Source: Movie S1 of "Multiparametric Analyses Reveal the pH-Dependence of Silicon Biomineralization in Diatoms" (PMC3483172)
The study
The authors grow the marine diatom Thalassiosira weissflogii in media of different pH and measure growth, silicon content, internal pH, the formation of valves (the main parts of the silica shell) and the pattern of finished valves.

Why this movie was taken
It is part of the basic description of valve formation in single living cells, and the text cites it for cells grown at pH 7.8. Cells are not immobilised: they lie in a thin capillary under slow, constant flow of medium, which can shift them. The medium contains HCK-123, a fluorescent weak base that collects in acidic compartments and becomes trapped in newly made silica. Right panel: HCK-123 fluorescence, shown in grey. Left panel: fluorescence quantified by the authors (arbitrary units) against time in minutes, with a dot at the current point. Single-plane images, 10x objective, 31 images at 3.33 mHz (one every 5 min), time axis from 0 to 150 min. No scale bar; cells are about 10 µm wide.

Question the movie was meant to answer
How do the amount and the distribution of HCK-123 signal in a single cell change over time during valve formation?

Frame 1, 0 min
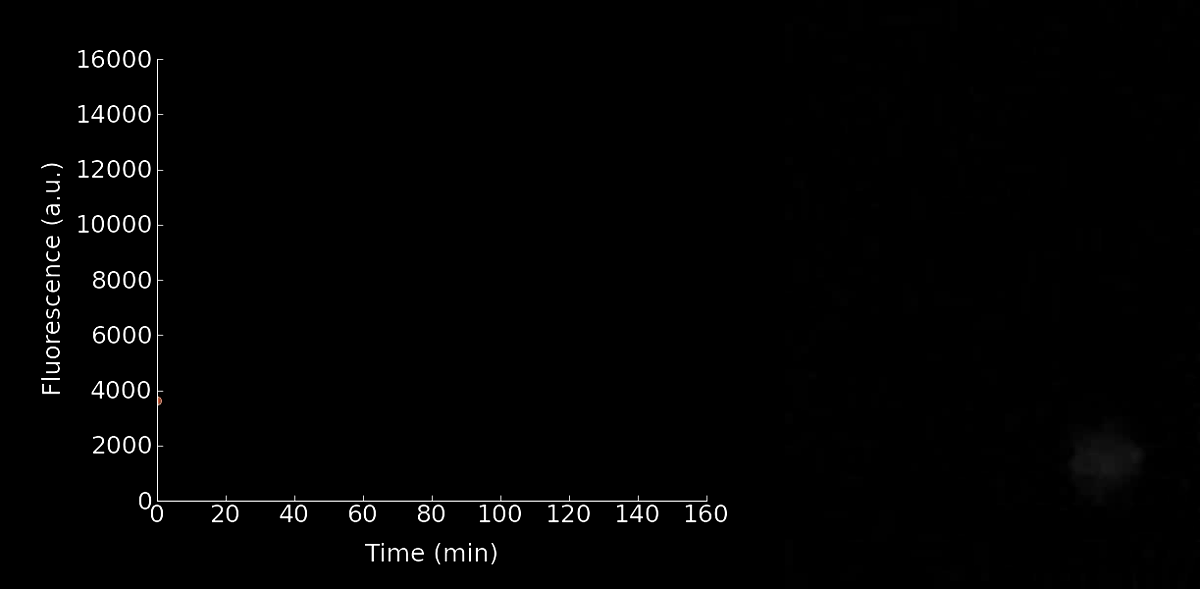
A diatom cell lives inside a two-part silica shell, each part made of a valve plus encircling girdle bands. In diatoms generally, each daughter cell makes its missing valve after the protoplast divides, while both still sit inside the parent shell. Transporters take up silicic acid, which polymerises in a flat, membrane-bound silica deposition vesicle just beneath the new division plane. Proteins and polyamines there guide silica formation, and the finished valve is then exocytosed. The vesicle's lumen is acidic, so HCK-123 crosses membranes uncharged, is protonated and retained there, and is then locked into the growing silica. Rising, localised signal should therefore report new silica, although dye held only by acidity, in the vesicle or in vacuoles, also contributes. The movie asks how fast one cell builds up this signal, and where.

At the start, this cell shows no sign of a valve under construction: its fluorescence is dim and diffuse over the cell body, with no bright band or disc, and the trace begins at about 3,600 units. This baseline probably comes from dye in vacuoles and other acidic compartments, perhaps with some autofluorescence. The cell is probably just before deposition, but its division stage cannot be seen, and at 10x a very thin early vesicle would go unnoticed.

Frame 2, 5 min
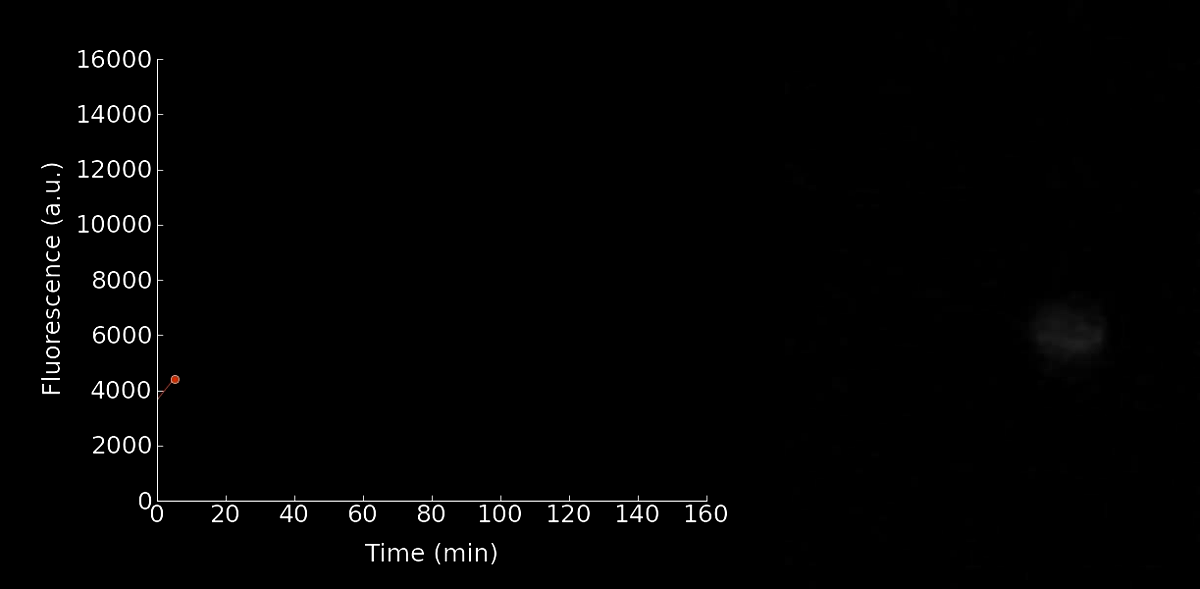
The cell may be starting to lay down a new valve: its HCK-123 signal has risen by about a fifth, from roughly 3,600 to 4,400 units, and a slightly brighter, faint band now crosses much of the cell's width where the signal had been diffuse. A silica deposition vesicle spreading as a thin sheet under the division plane would look like this when seen edge-on. The early gain could come from dye protonated in the acidic lumen as well as dye already trapped in polymerising silica, and the signal cannot separate the two.

The evidence is still weak. The flow has carried the cell between the two images, so a tilt or a change of focus could sharpen a structure that was already there and raise the reading. Dim signal persists on both sides of the band, probably the same vacuolar and background dye as before. If this is deposition, the band should stay in place within the cell and keep brightening.

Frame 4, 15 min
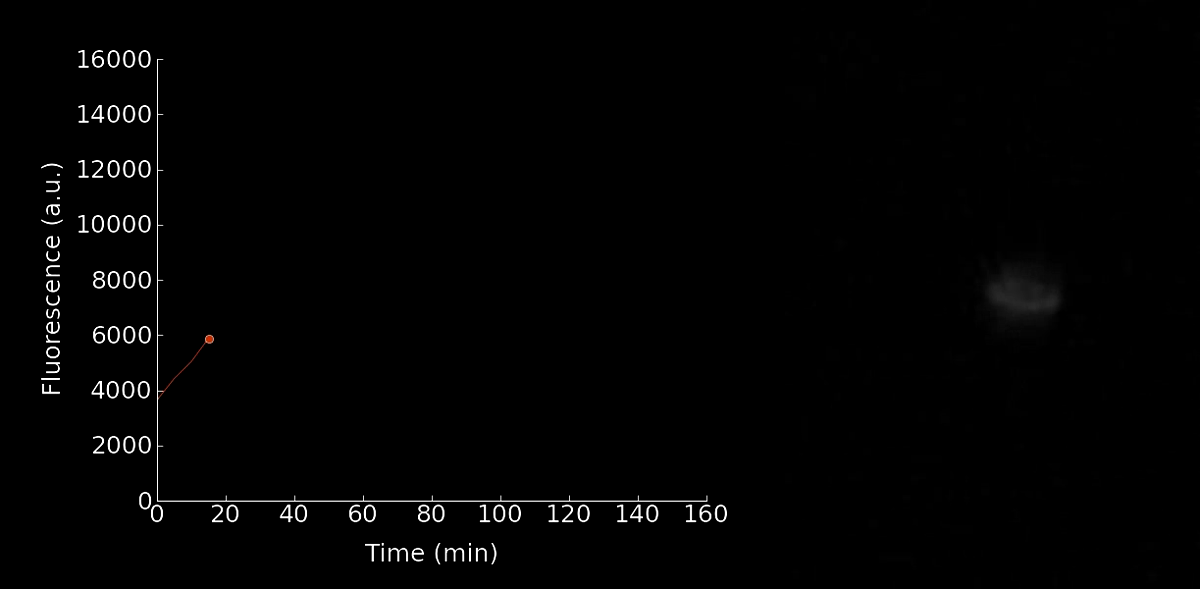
The cell now looks to be depositing a new valve: the two things expected of deposition have both happened. The band has stayed in the same place within the cell while the flow moved it, and HCK-123 signal has kept climbing, from about 4,400 through 5,000 to 5,800 units. Gains of roughly 650 to 800 units every 5 min, with no reversal, make a chance focus change a weaker explanation. Not all of the climb is valve, however. Dim signal over the rest of the cell has also risen by about a third since 5 min, so vacuoles and other acidic compartments are probably still taking up dye, although light blurred out of the band adds to it.

The band already spanned most of the cell's width at 5 min and has hardly lengthened since, so its own gain comes mainly from brightening. In the related T. pseudonana, the vesicle spans the whole midplane before silica becomes detectable [PMC5525289]. Here that first spread was probably largely over, or too faint to see. The band's gentle curve, with upturned ends, fits a disc or shallow dish seen obliquely. Two sister valves lying back to back would probably merge into one band at 10x.

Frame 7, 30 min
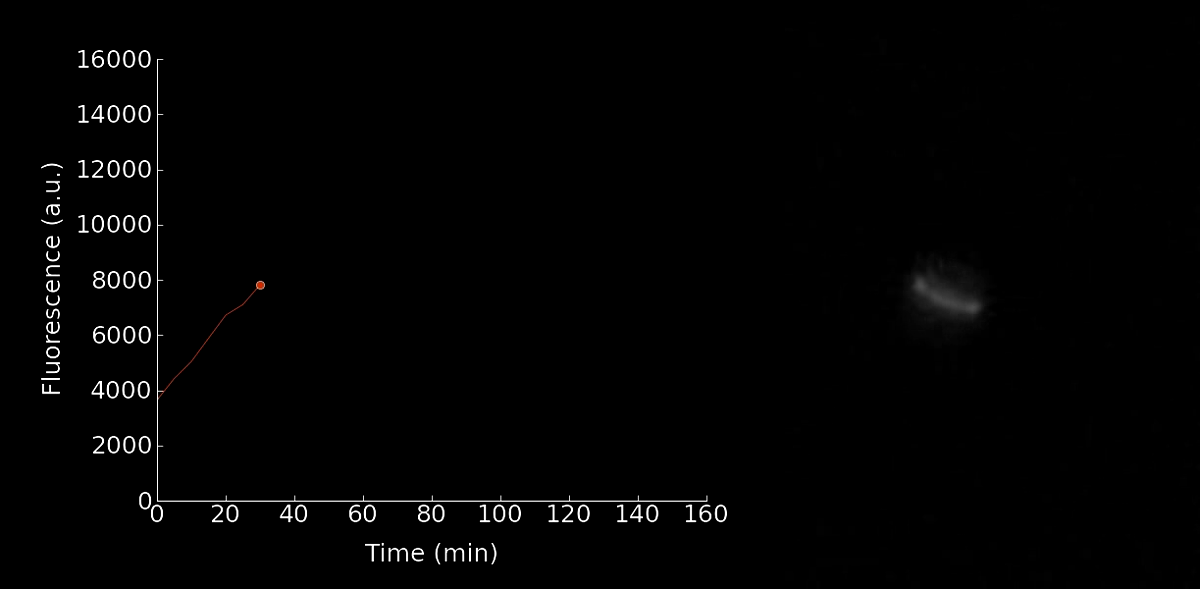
The cell keeps loading silica and dye into the same valve-sized sheet: HCK-123 signal rises from about 5,900 to 7,800 units, now just over twice its starting level. The gain dips to roughly 400 units between 20 and 25 min, then recovers to about 700, too brief a change to call a slowdown. The band brightens without lengthening, which supports thickening or filling of a sheet that had already spread.

The signal is also more concentrated in the band, with small bright spots at both ends. A uniform disc seen edge-on should look brightest in the middle, where the line of sight crosses most material, so bright ends suggest extra signal around the rim. In this species the valve margin turns into a mantle and carries a ring of tubular processes (fultoportulae), so rim silica is a plausible source, though these are unresolved at 10x. The cell has also turned in the flow, and a more edge-on view probably explains part of the sharpening.

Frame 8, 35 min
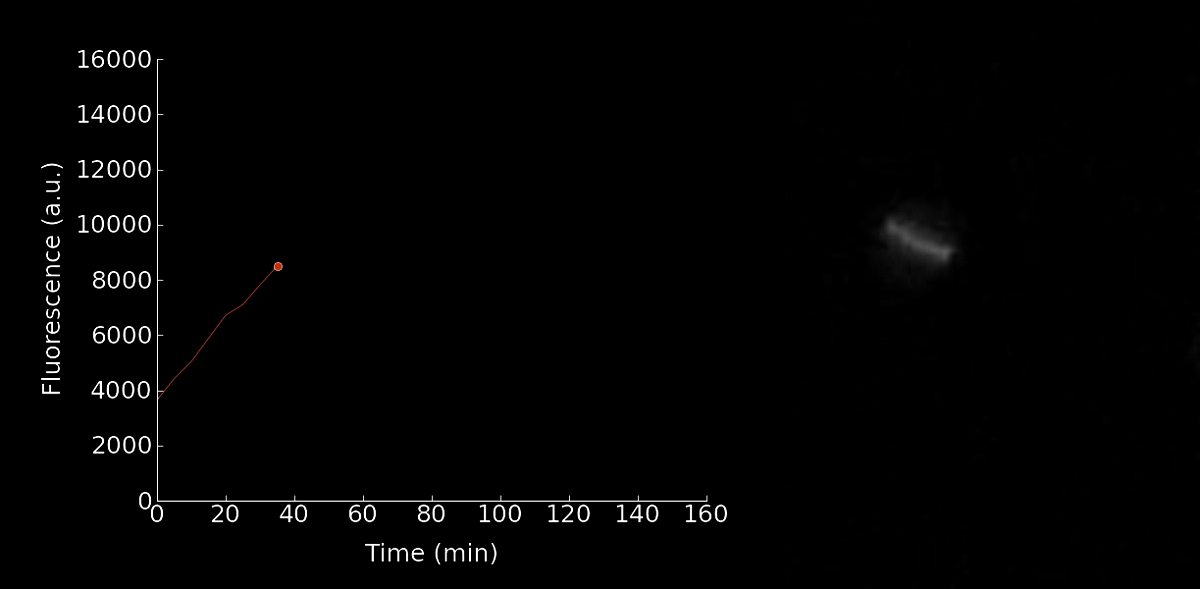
The cell goes on adding silica and dye to the new valve at an unchanged pace: HCK-123 signal rises from about 7,800 to 8,500 units, a gain of roughly 700 in 5 min. That matches the step before it, so the dip at 20 to 25 min was not the start of a slowdown. The band keeps its length, and its middle is now nearly as bright as its ends, so material is probably still being added across the valve face and not only at the rim.

Both ends stay bright although the cell has drifted and turned slightly, which makes a rim enriched in dye more likely than a chance of viewing angle. The end spots also look a little broader across the band, as a mantle turning up at the valve edge might, but blur at 10x could do the same. The band has flattened, which supports reading its earlier curve as partly an effect of tilt.

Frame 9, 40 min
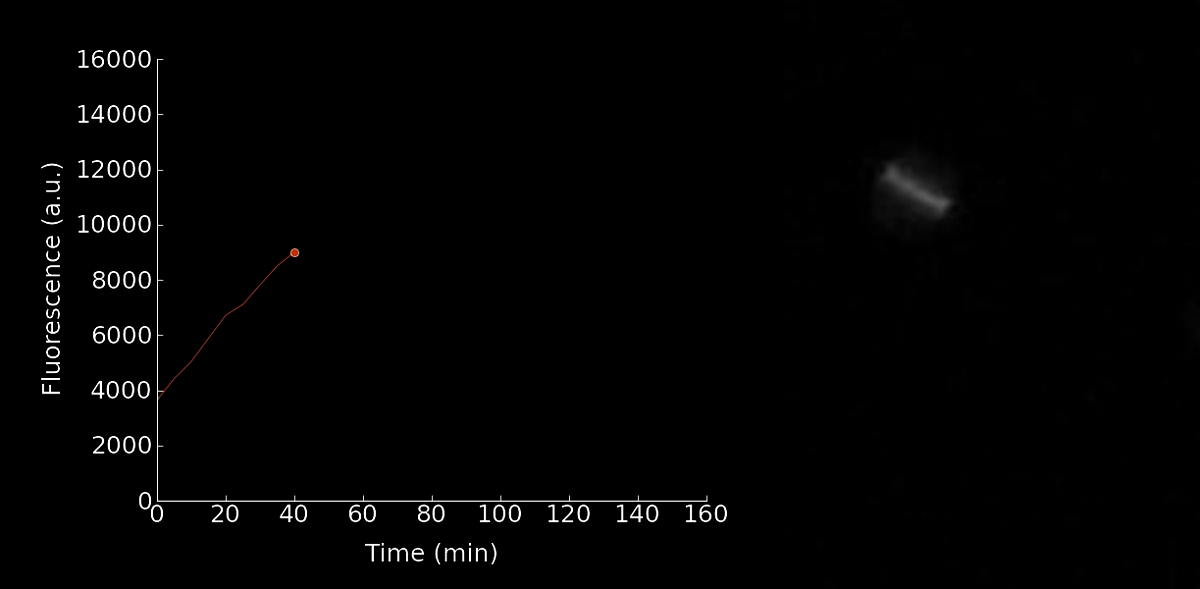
The cell is still building up silica and dye in the same sheet, and the sheet's outline now hints at two sister valves back to back. The band is straighter, and both ends flare to either side of it, like the ends of an I-beam. A single valve's mantle would turn up on one side only, whereas sister valves' mantles point away from each other, each toward its own daughter protoplast. The dim signal flanking the band on both sides fits two daughters, though no boundary between them is visible. A tilted bright rim blurred at 10x could mimic the flare, so this remains probable.

HCK-123 signal rises from about 8,500 to 9,000 units, a smaller gain than the previous 700 but within the earlier spread. The band has not lengthened, so the valve diameter still looks set, with material probably going into the face and margin.

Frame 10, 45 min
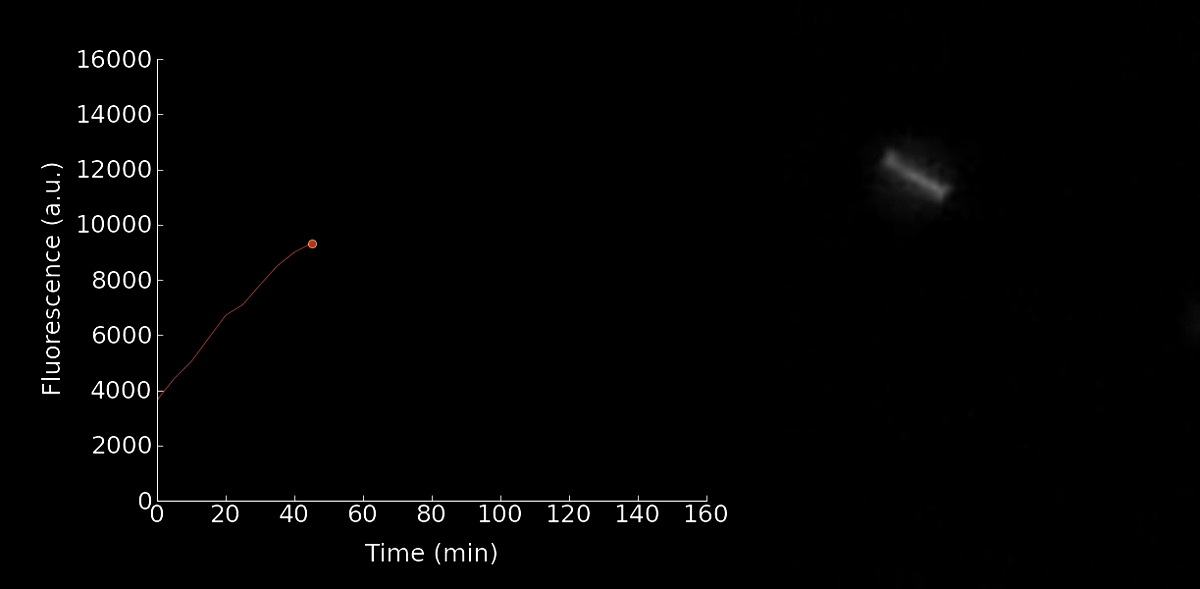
The cell is still adding dye to the new valves, but uptake may be starting to slow: HCK-123 signal rises only from about 9,000 to 9,300 units, the smallest gain so far. The last three steps were roughly 700, 500 and 300, a steady decline rather than a single dip like the one at 20 to 25 min, although one more recovery would undo this reading. If the slowing is real, the vesicle may have less unfilled space or fresh silica to trap dye, or its lumen may be becoming less acidic. Loss of focus is an unlikely cause, because the band is thinner and its face brighter than at 40 min; uneven illumination as the cell drifts could still lower the reading.

Both ends still flare to either side of a now very straight band, despite the drift. That persistence makes back-to-back sister valves with opposed mantles somewhat more likely. The band keeps its length and its face is now at least as bright as its ends, so dye is held across the whole valve face as well as at the margin.

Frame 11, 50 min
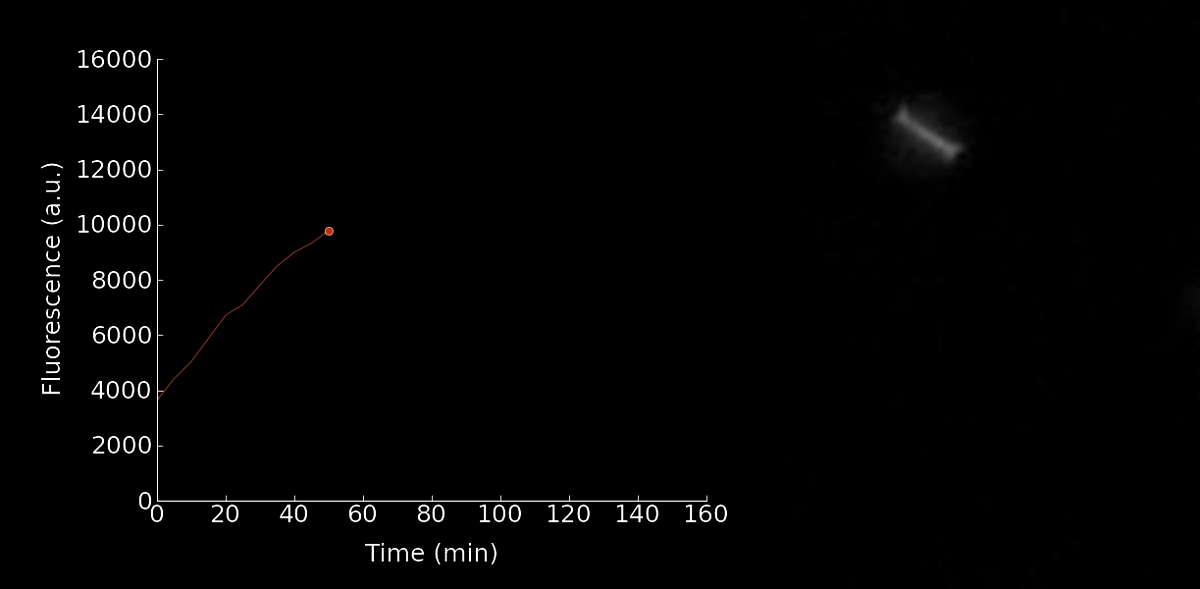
The cell is still loading dye into the new valves, and the steady decline suggested at 45 min has not held: HCK-123 signal rises from about 9,300 to 9,750 units, a gain of roughly 450 after 300. The last three steps still average about 400, against 600 to 800 for most of the earlier rise, so net accumulation may have settled at a lower pace. That would fit the bulk of each valve being laid down, with thickening continuing more slowly. The band is as thin and sharp as at 45 min, so defocus does not explain the slower pace, though uneven illumination along the cell's path could.

Both ends of the band fork, with short arms splaying outward to either side. Two sister valves, each with a rounded shoulder leading into a mantle that bends toward its own daughter, would leave such a notch between them at the rim. This strengthens the back-to-back reading, although the two valve faces remain merged. The band's length is unchanged.

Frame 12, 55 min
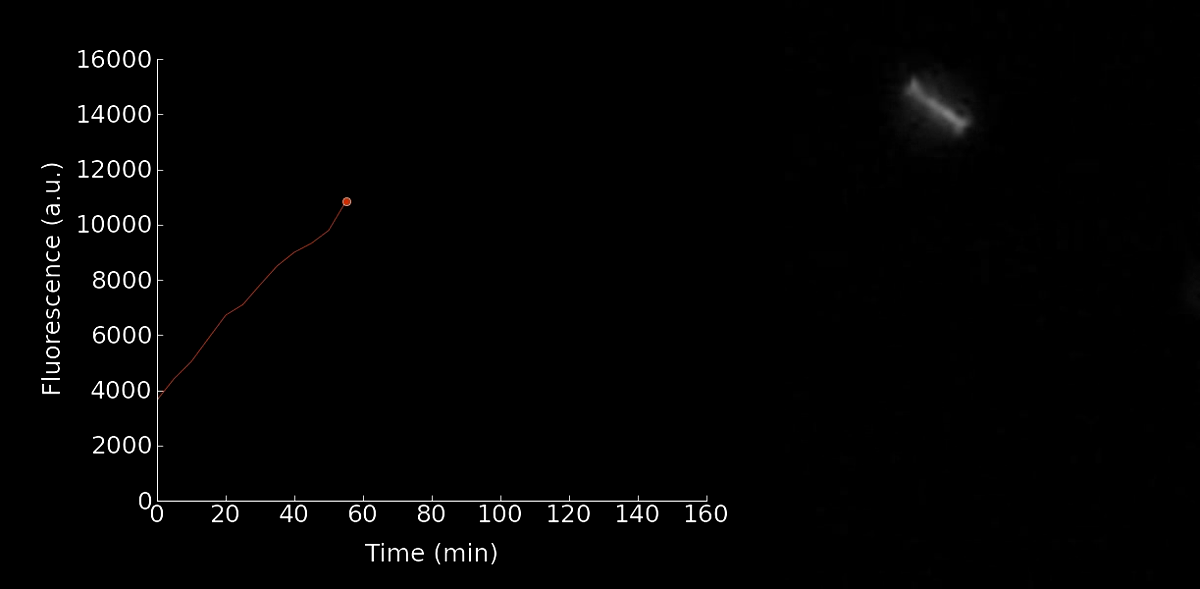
The cell is still loading dye into the new valves, and it has made up the ground it seemed to lose. HCK-123 signal rises from about 9,750 to 10,800 units, roughly 1,050 in 5 min and the largest gain so far. This corrects the 50 min suggestion of a lower, settled pace: since 40 min the gain averages about 600 per step, close to the average for the whole rise.

The jump cannot be credited to silica alone. The band and the dim cell body beside it brighten by the same fraction, about 11%, whereas deposition in the valves should favour the band. Brighter illumination at the cell's new place in the channel, or dye entering the whole cell, would raise both together. Recovered focus is less likely, because the band was already this thin at 45 min. Face and margin brighten about equally, the forked ends persist as the cell drifts, in keeping with opposed sister mantles, and the band's length is unchanged. Nothing yet indicates that the valves are complete.

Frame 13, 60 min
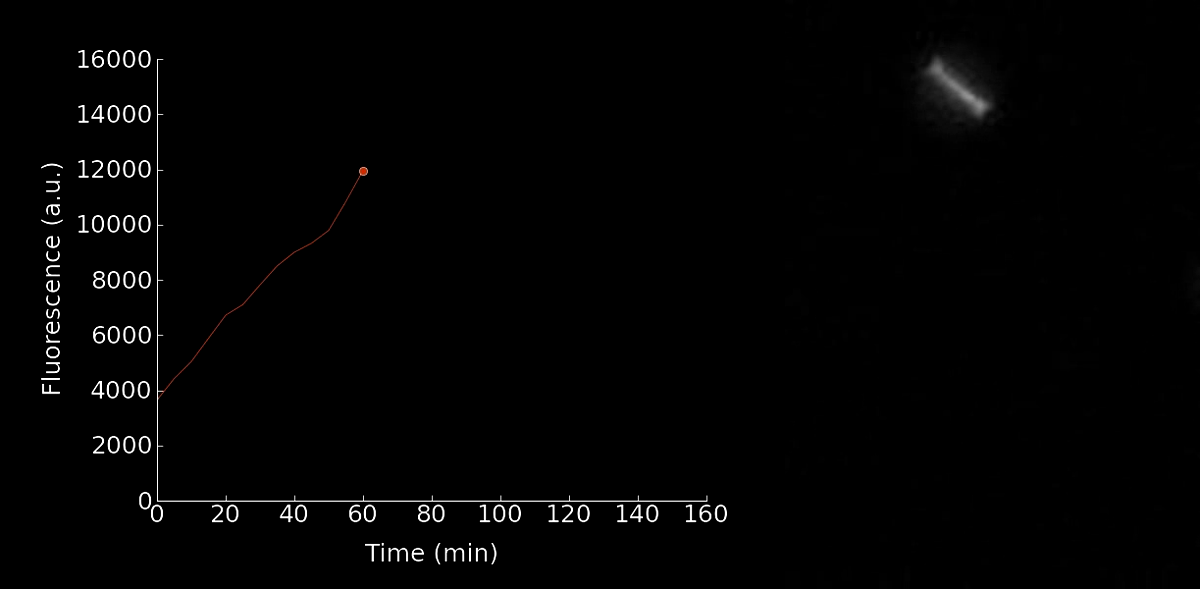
The cell is still adding dye, and probably silica, to the new valves. HCK-123 signal rises from about 10,800 to 11,900 units, a second step of roughly 1,100 that brings it to just over three times the starting level. This time the band gains more than the dim cell body, about 14% against 8%, as deposition in the valves should. Extending the 0 to 35 min trend (about 700 per step) also gives nearly 12,000 at 60 min, so the last two large gains have so far only cancelled the slow stretch from 40 to 50 min. A real lull followed by faster filling fits, and so does steady deposition read through uneven illumination. Further gains near 1,000 would take the trace above that trend and favour true acceleration.

The signal stays in the same valve-wide band, with no lengthening. The ends still flare, but the valve face now outshines them, most strongly between its middle and one end. Silica is therefore probably thickening the face and not only the margin; the lopsidedness may be tilt, because two flat valves seen edge-on should look symmetrical.

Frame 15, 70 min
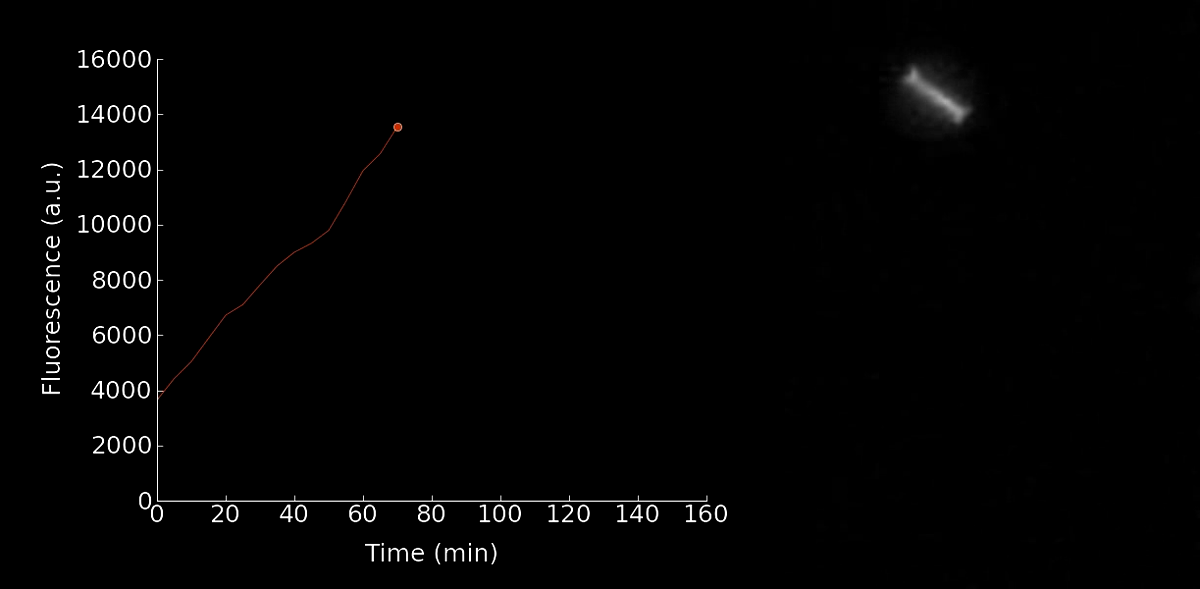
The cell is still adding dye, and probably silica, to the new valves at about its original average pace. HCK-123 signal rises from about 11,900 through 12,500 to 13,500 units, nearly four times the start. Extending the early trend of 700 per step predicts about 13,400 at 70 min, so the trace has rejoined that line without clearly passing it. This weakens the case for lasting acceleration; a lull followed by catch-up, or steady deposition read through uneven illumination, would both fit. The band gains about 17% over these 10 min and the dim cell body about 9%, so most of the new signal is in the valves.

Both ends fork, which further supports sister valves with opposed mantles. The valve face still outshines the ends, again most strongly between its middle and one end, while the band keeps its length, so silica is probably still thickening the face. There is no plateau yet to suggest completion.

